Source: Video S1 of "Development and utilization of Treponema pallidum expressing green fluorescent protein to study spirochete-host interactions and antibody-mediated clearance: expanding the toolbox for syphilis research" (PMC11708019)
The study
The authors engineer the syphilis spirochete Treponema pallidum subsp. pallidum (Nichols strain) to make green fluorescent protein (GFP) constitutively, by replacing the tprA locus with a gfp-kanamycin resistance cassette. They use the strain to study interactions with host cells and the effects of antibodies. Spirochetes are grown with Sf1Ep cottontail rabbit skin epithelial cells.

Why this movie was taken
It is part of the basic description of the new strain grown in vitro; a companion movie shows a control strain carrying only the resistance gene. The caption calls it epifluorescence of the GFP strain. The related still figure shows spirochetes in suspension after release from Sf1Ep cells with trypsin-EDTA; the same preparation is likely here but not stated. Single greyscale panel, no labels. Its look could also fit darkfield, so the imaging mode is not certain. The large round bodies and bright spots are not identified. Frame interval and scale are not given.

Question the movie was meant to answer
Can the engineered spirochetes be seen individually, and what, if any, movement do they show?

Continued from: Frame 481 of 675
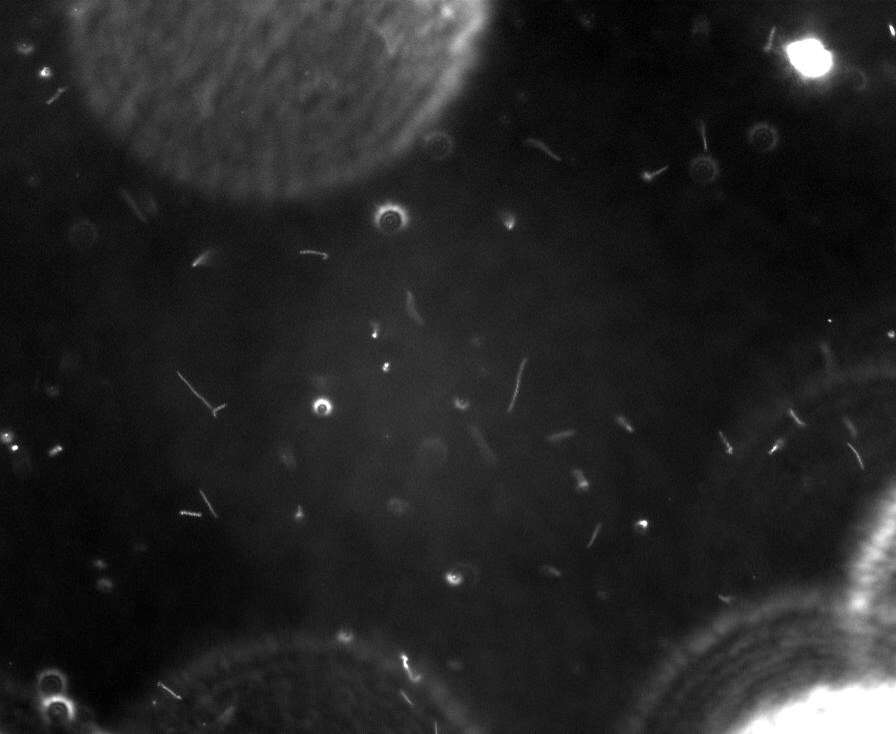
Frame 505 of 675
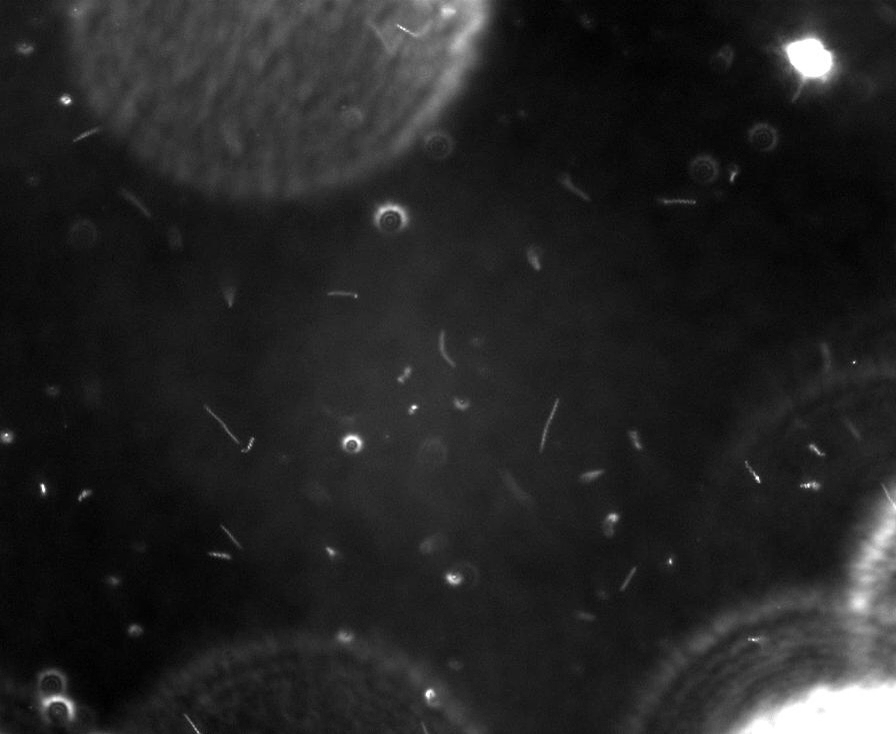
The spirochetes keep flexing while the stream carries them, and the clearest case is the cell that left the upper round body earlier, now blurred and farther downstream. It bows one way, straightens, then bows the opposite way late in this interval, with little turning of its long axis. Periplasmic flagella bending the cylinder fit this, though a curved cell rolling would look alike.

At the far left, the hinged end segment resumes moving after its pause: it steepens and shows beads, while the shaft stays straight. Near the faint ringed bodies, a short bright-ended cell lengthens into a level, beaded rod, whereas the kinked cell over the lower round body shrinks to a bright spot; both fit tipping in depth.

The beaded cell that lagged by the bright ragged body moves on past it, so it had not adhered. The blurred filament over the right-hand body stays put, strengthening the case for attachment, as do the two earlier place-holders. Free cells still match the ringed tracer, giving no sign of swimming.

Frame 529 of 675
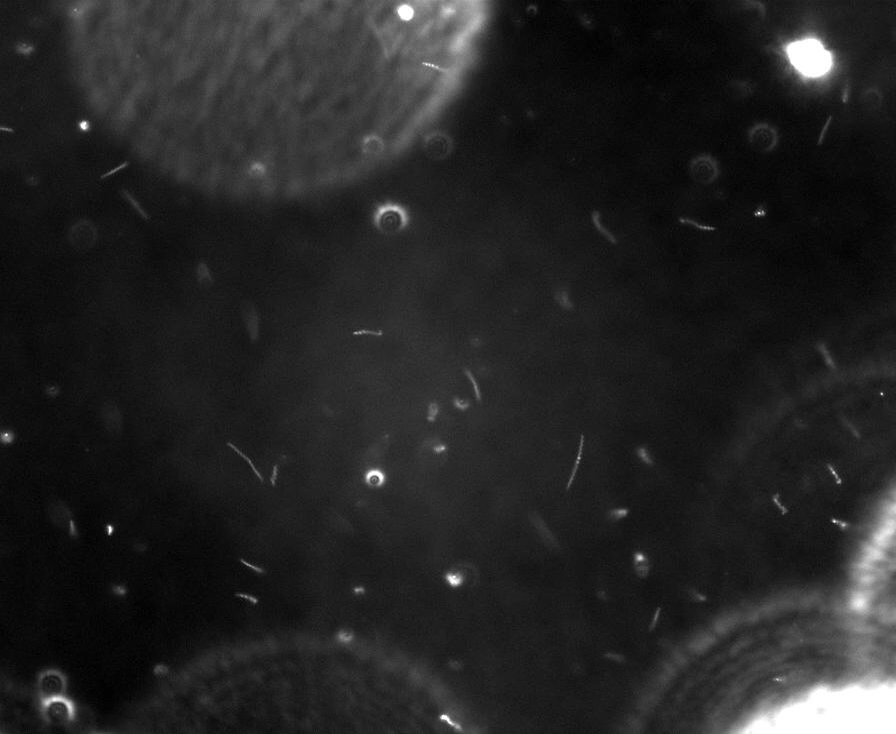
The spirochetes give their strongest sign yet of active flexing: the cell followed from the upper round body, now in mid-field just upstream of a stationary small ringed body, bows one way, flips to the opposite bow, reverses again and flips back, all while its long axis turns little. Repeated alternation fits periplasmic flagella bending the cylinder better than one shear-driven turn, though a curved cell spinning about its long axis would look similar; those flagella could also drive that spin. A long neighbour stays almost straight, so cells still differ.

At the far left, a small gap now shows between the shaft and its short end segment. That tilts the reading toward two loosely linked cells, but a joint out of focus could also hide there. Over the lower round body, the bright spot lengthens back into a rod, supporting reversible tipping in depth.

A filament beside the bright ragged body drifts clear, so it was not firmly attached. Free cells match the ringed tracer's travel, leaving swimming unsupported, while the place-holding filaments remain.

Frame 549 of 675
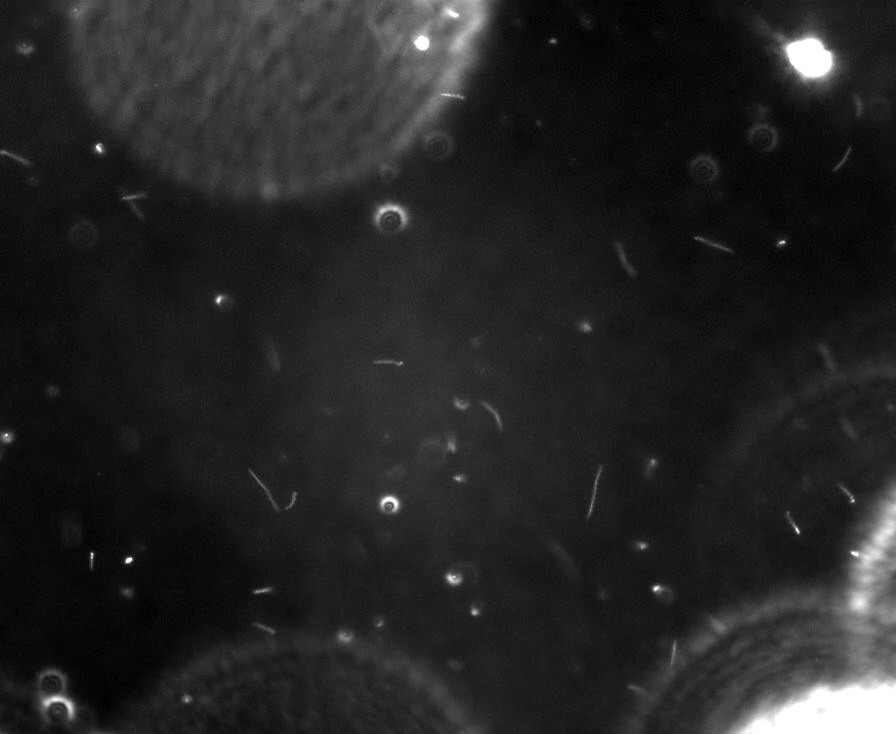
The mid-field spirochete keeps alternating its bend, and the order now looks close to cyclic. It arches strongly one way, straightens, bows the opposite way, straightens and arches the first way again, while its long axis turns little. This fits sustained motion driven by periplasmic flagella better than a chance thermal bend. Passing through straight between opposite bows is also what a curved cell spinning about its long axis would show. Its long neighbour makes only shallow curves, so activity or stiffness appears to vary among cells.

At the far left, the short segment meets the shaft in a hook, then shows a narrow gap again and curves on its own while the shaft stays nearly straight. Independent bending supports two loosely linked cells, without excluding a flexible joint.

The mid-field cell and its neighbours travel about as far as the ringed tracer, so flow still explains their movement. The place-holding filaments remain; a drifting cell now crosses the one beyond the upper round body, so overlap need not mean contact.

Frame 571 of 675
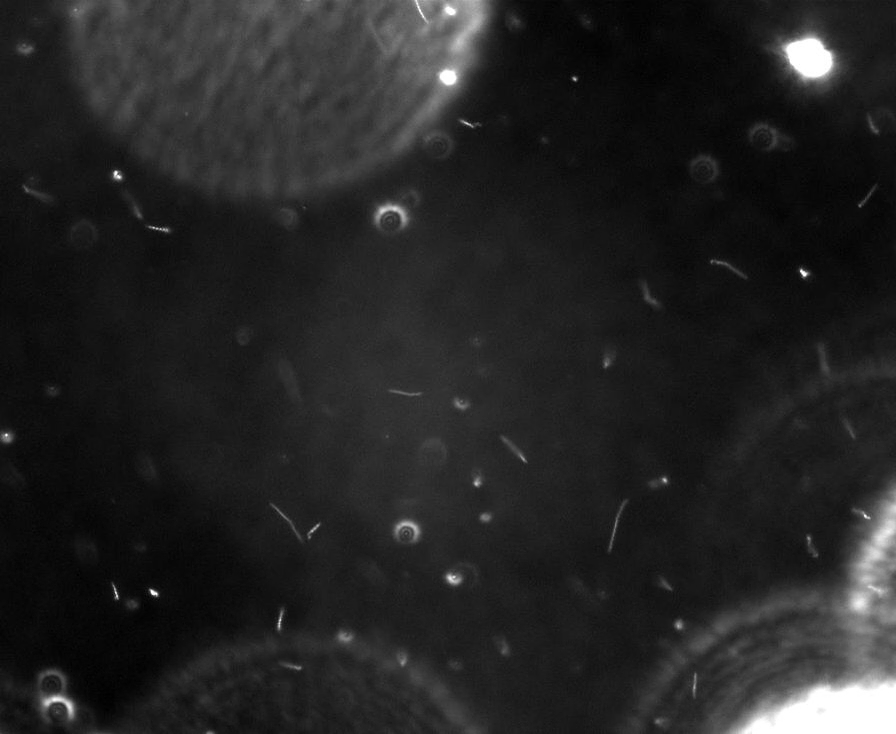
The mid-field spirochete goes through another round of bending: it stays arched, straightens, bows the opposite way, arches back strongly and ends straight, with its long axis broadly oblique throughout. The alternation is now clearly rhythmic, since arches of the same sense recur about every 18 frames. So steady a rhythm points to rotating periplasmic flagella rather than thermal bending or a shear-driven turn, though a bowed cell spinning about its long axis still cannot be separated from one that truly flexes. The long neighbour again shows only shallow bows and a slight S.

The shaft and short segment keep their narrow gap and drift together, while the segment hooks, partly opens, hooks again and straightens into a beaded rod. This further favours two cells, perhaps joined by something unseen, over one hinged cell.

The drifting cell crossing the place-holding filament below the upper round body pulls clear, its beads now regular, while the filament stays, so they did not bind. Above the lower round body, a short cell turns steadily from level to nearly upright, a one-way turn that tumbling or shear could explain. The ringed tracer begins to lag and its ring broadens, so it has probably sunk toward slower fluid; cells still move together in one direction, so swimming remains unsupported.

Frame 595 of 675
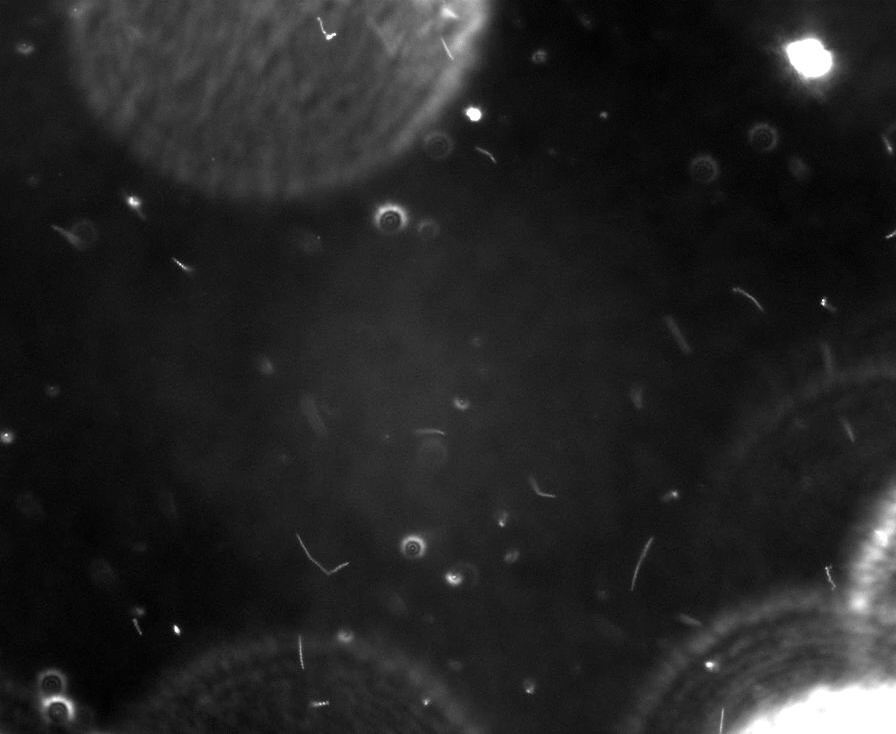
The mid-field spirochete keeps its rhythm: from straight it hooks, bows, kinks, briefly straightens and hooks again while its long axis stays mostly oblique. The sharp end-bend returns about one cycle after it first appears, at nearly the same point in the sequence. That suits a bent or corkscrew-shaped cell turning steadily about its long axis at least as well as local bending, so the two remain unseparated. Periplasmic flagella could drive either. The longer cell downstream shows only a gentle bow.

The shaft and short segment now meet end to end, and their angle opens from acute to slightly obtuse. This weakens my preference for two cells; a single cell with a flexible joint that passes out of focus fits again.

Below the upper round body, the beaded cell turns steadily from level to oblique, which tumbling or shear could explain. The ringed tracer now moves less than half as far as nearby cells, so it is no longer a reliable reference, but the compact bright particle at the upper body's edge keeps about their speed. Swimming therefore remains unsupported.

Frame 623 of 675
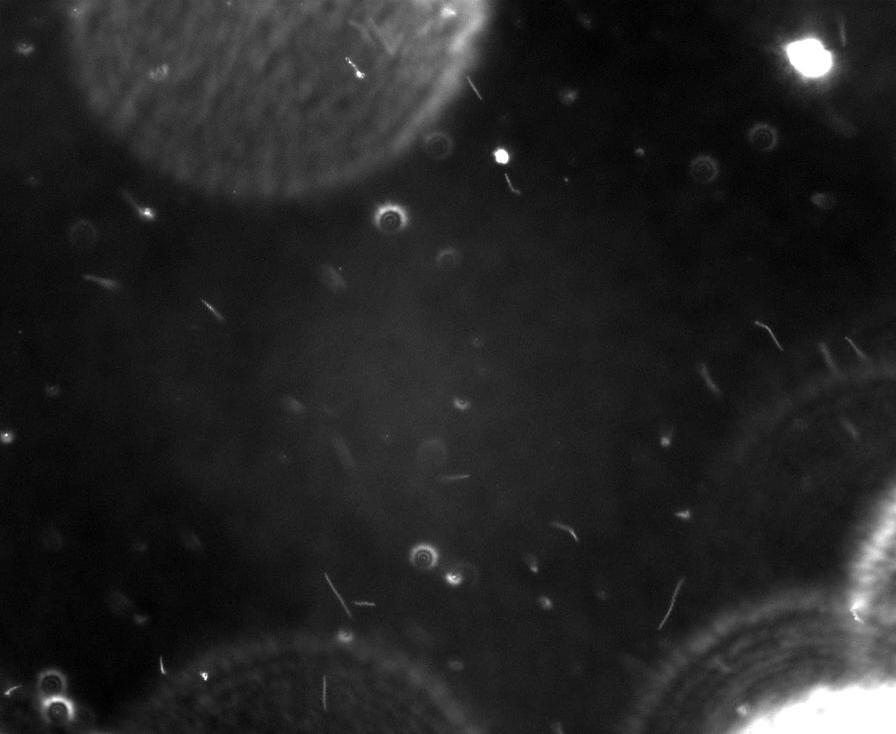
The spirochetes keep alternating their bends while the fluid carries them, and now several cells do so at once. The mid-field cell opens its sharp hook, arches the opposite way, straightens, hooks again and arches back, its long axis staying oblique. Near the right-hand round body, the cell that earlier lagged by the bright ragged body goes twice from arched to nearly straight, passing through a shallow S; an S cannot come from a rigid simple bow spinning, though a rigid corkscrew could show one. A smaller cell beside the compact bright particle hooks one way, straightens, then hooks the other. Periplasmic flagella probably drive all three.

The short segment swings level and now lies beside the shaft's lower part, across a gap, instead of meeting its end. This tips the reading back toward two loosely associated cells.

The mid-field cell travels about as far as the bright particle, while the other two flexing cells lag by about a fifth in the same direction, probably because they lie in slower fluid. Even vigorous bending therefore yields no detectable swimming. The filaments at the right-hand body stay put, still consistent with attachment.

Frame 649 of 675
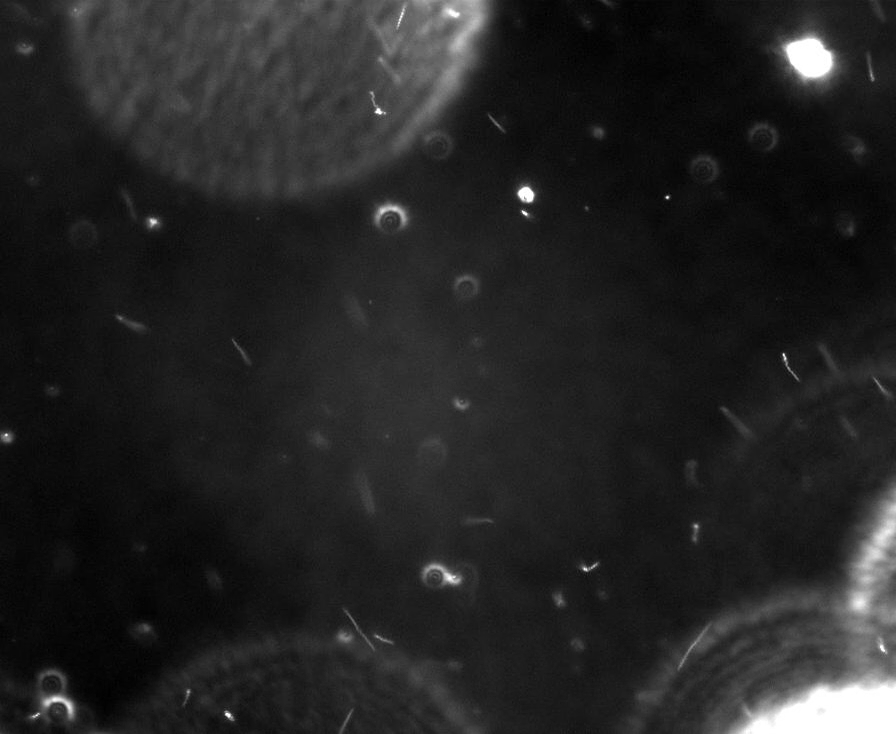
The spirochetes keep flexing as passengers of the stream, and the cell near the right-hand round body shows it best: its arch opens to nearly straight, then its upstream end folds into a hook, and it finishes as a beaded, kinked body. A bend forming at one end while the rest stays fairly straight points to local bending, probably by periplasmic flagella, rather than only a rigid bow spinning. The mid-field cell also shortens, hooks and ends as a shallow V.

The cell beside the compact bright particle does something else: its hook straightens, then it shortens steadily to a bright spot, most simply by tipping end-on, which tumbling alone could cause.

The short segment steepens again but still travels beside the shaft across a narrow gap, consistent with two loosely associated cells. The mid-field cell moves nearly as far as the bright particle and the right-hand cell somewhat less, both in the stream's direction, so swimming remains unsupported. Two filaments at the right-hand body hold their places, still suggesting attachment.

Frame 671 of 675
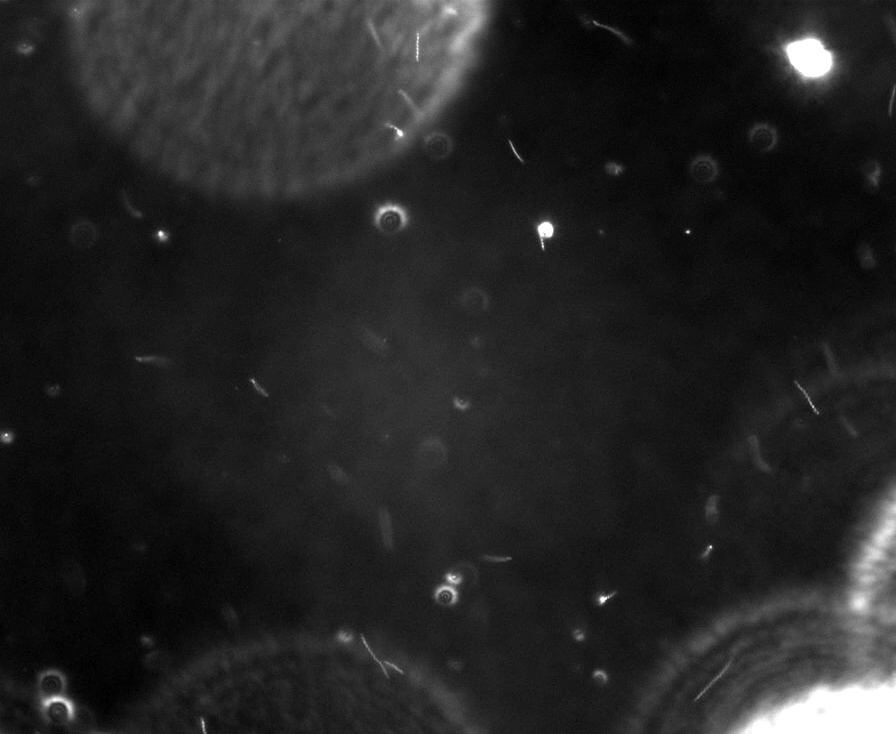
The spirochetes keep bending and turning as the stream carries them. The cell near the right-hand round body goes from kinked to arched, hooks at one end, then straightens into a regular beaded rod, probably showing its helical wave. Periplasmic flagella probably drive this repeated reshaping, with tumbling adding to it.

The cell beside the compact bright particle lengthens again from a spot into a beaded rod, supporting reversible tipping in depth. Its near end now meets or overlaps the particle and stays there as they drift, so a loose attachment is possible. The mid-field V does the reverse, shrinking to a bright spot with a short tail.

The short segment now appears to touch the lower shaft again, so two cells remain likelier but unproven. Free cells still match the particles' drift, while two filaments at the right-hand body hold their places. Individual cells are thus resolved and appear to flex, without detectable swimming.

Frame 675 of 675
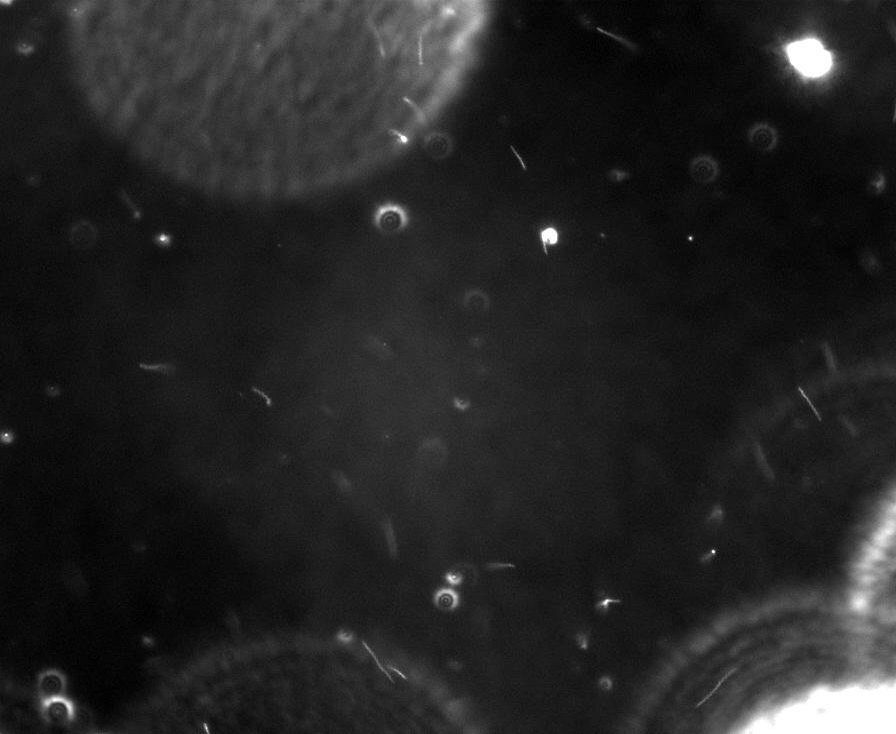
The spirochetes are still reshaping within the stream as the movie ends, even over these few frames. A blurred cell at the edge of the right-hand round body loses its curve almost at once and stays nearly straight. A small cell left of mid-field goes the other way, from fairly straight to arched. Flexing by periplasmic flagella probably explains both, though a rolling curved cell could also appear to straighten or bow. The beaded rod near the right-hand body becomes a smoother line, perhaps because its helix rotates or shifts in focus.

The cell at the compact bright particle still travels with it, but less of the cell now shows beyond the particle; loose attachment and overlap both remain possible. Free cells move about as far as the tiny bright specks, while the two filaments at the right-hand body hold their places.

Overall, single cells are resolved and many appear to flex without detectable swimming. The movie alone cannot prove that their signal is GFP, and the companion recording captioned as the resistance-only strain also shows bright single cells, so being visible is not by itself evidence of GFP.

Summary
*Treponema pallidum* is a slender spirochete whose periplasmic flagella, in earlier work, rotate and flex the cell but usually propel it poorly in thin liquid. Here most cells were suspended at several depths and carried by one stream, which slowed by roughly a third over the movie; without a frame interval, I give times as frames. Drift and differing shape changes appeared by frame 3. Two cells came to rest early: one over the upper round body by about frame 25, and one just beyond it at about frames 51–61. Through frames 89–505, free cells bowed, hooked, straightened and tipped in depth, some showing regular beads, probably the helical wave. One cell followed from frame 325 to the end alternated its bends with a steady period of about 18 frames at 505–641. Another showed a shallow S and later an end hook (595–649). Free cells broadly kept pace with drifting particles. A ringed tracer matched them until about frame 550 but lagged later, perhaps nearer a surface. Four filaments held their places to the end, suggesting attachment. Reshaping continued to frame 675.

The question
The movie answers this partly. It clearly resolves individual spirochetes from frame 1, with beaded bodies plain at frames 225, 451 and 571. Cells bend, straighten and rotate; the best evidence for powered motion is the regular rhythm at frames 505–641, which thermal bending or shear would not be expected to keep. Steady spinning of a bent or corkscrew-shaped cell and true flexing could both produce it. Tumbling and shear probably explain many other turns. Long cells strayed sideways from the stream no more than compact bright objects did, by only about 5% of the drift speed, so I found no detectable swimming, though slow propulsion could hide within that. The movie alone cannot establish that the signal is GFP, because scattered light could look similar. The companions do not settle it: the recording captioned as the resistance-only strain also shows bright single cells, and it matches frame for frame the one captioned as wild type from rabbit testes, so at least one caption or file is probably misassigned. A resistance-only control under identical, confirmed imaging is needed.

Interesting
A long shaft and short segment travelled together from about frame 395 to 675, despite changing angles and gaps (451, 571, 675). They could be incompletely separated daughters, stuck cells or one cell with a flexible joint. I moderately favour two cells. Membrane dye with faster three-dimensional imaging, or cryo-electron tomography of similar forms, could distinguish these.

Flexing differed among neighbours: the mid-field cell alternated its bends while a longer cell nearby curved only about a sixth as much. This could reflect energy state, trypsin-EDTA damage if used, or growth stage. I am confident of the difference, not the cause. Tracking curvature alongside a viability dye, with de-energized cells as controls, would test it.

Some filaments held position within the flow. The cell that halted beyond the upper round body stayed from about frame 61 to 675, hooking its free end at 221–241; one over the upper round body stayed from about frame 25 and swung end-on and back (94–165); two at the right-hand body were in place by about frame 33. This resembles the stable single-pole attachment reported in epithelial co-culture [PMC13720188], but the target here is unknown. Depth imaging with labelled host membranes, increasing flow and comparing cell-free glass would test adhesion.

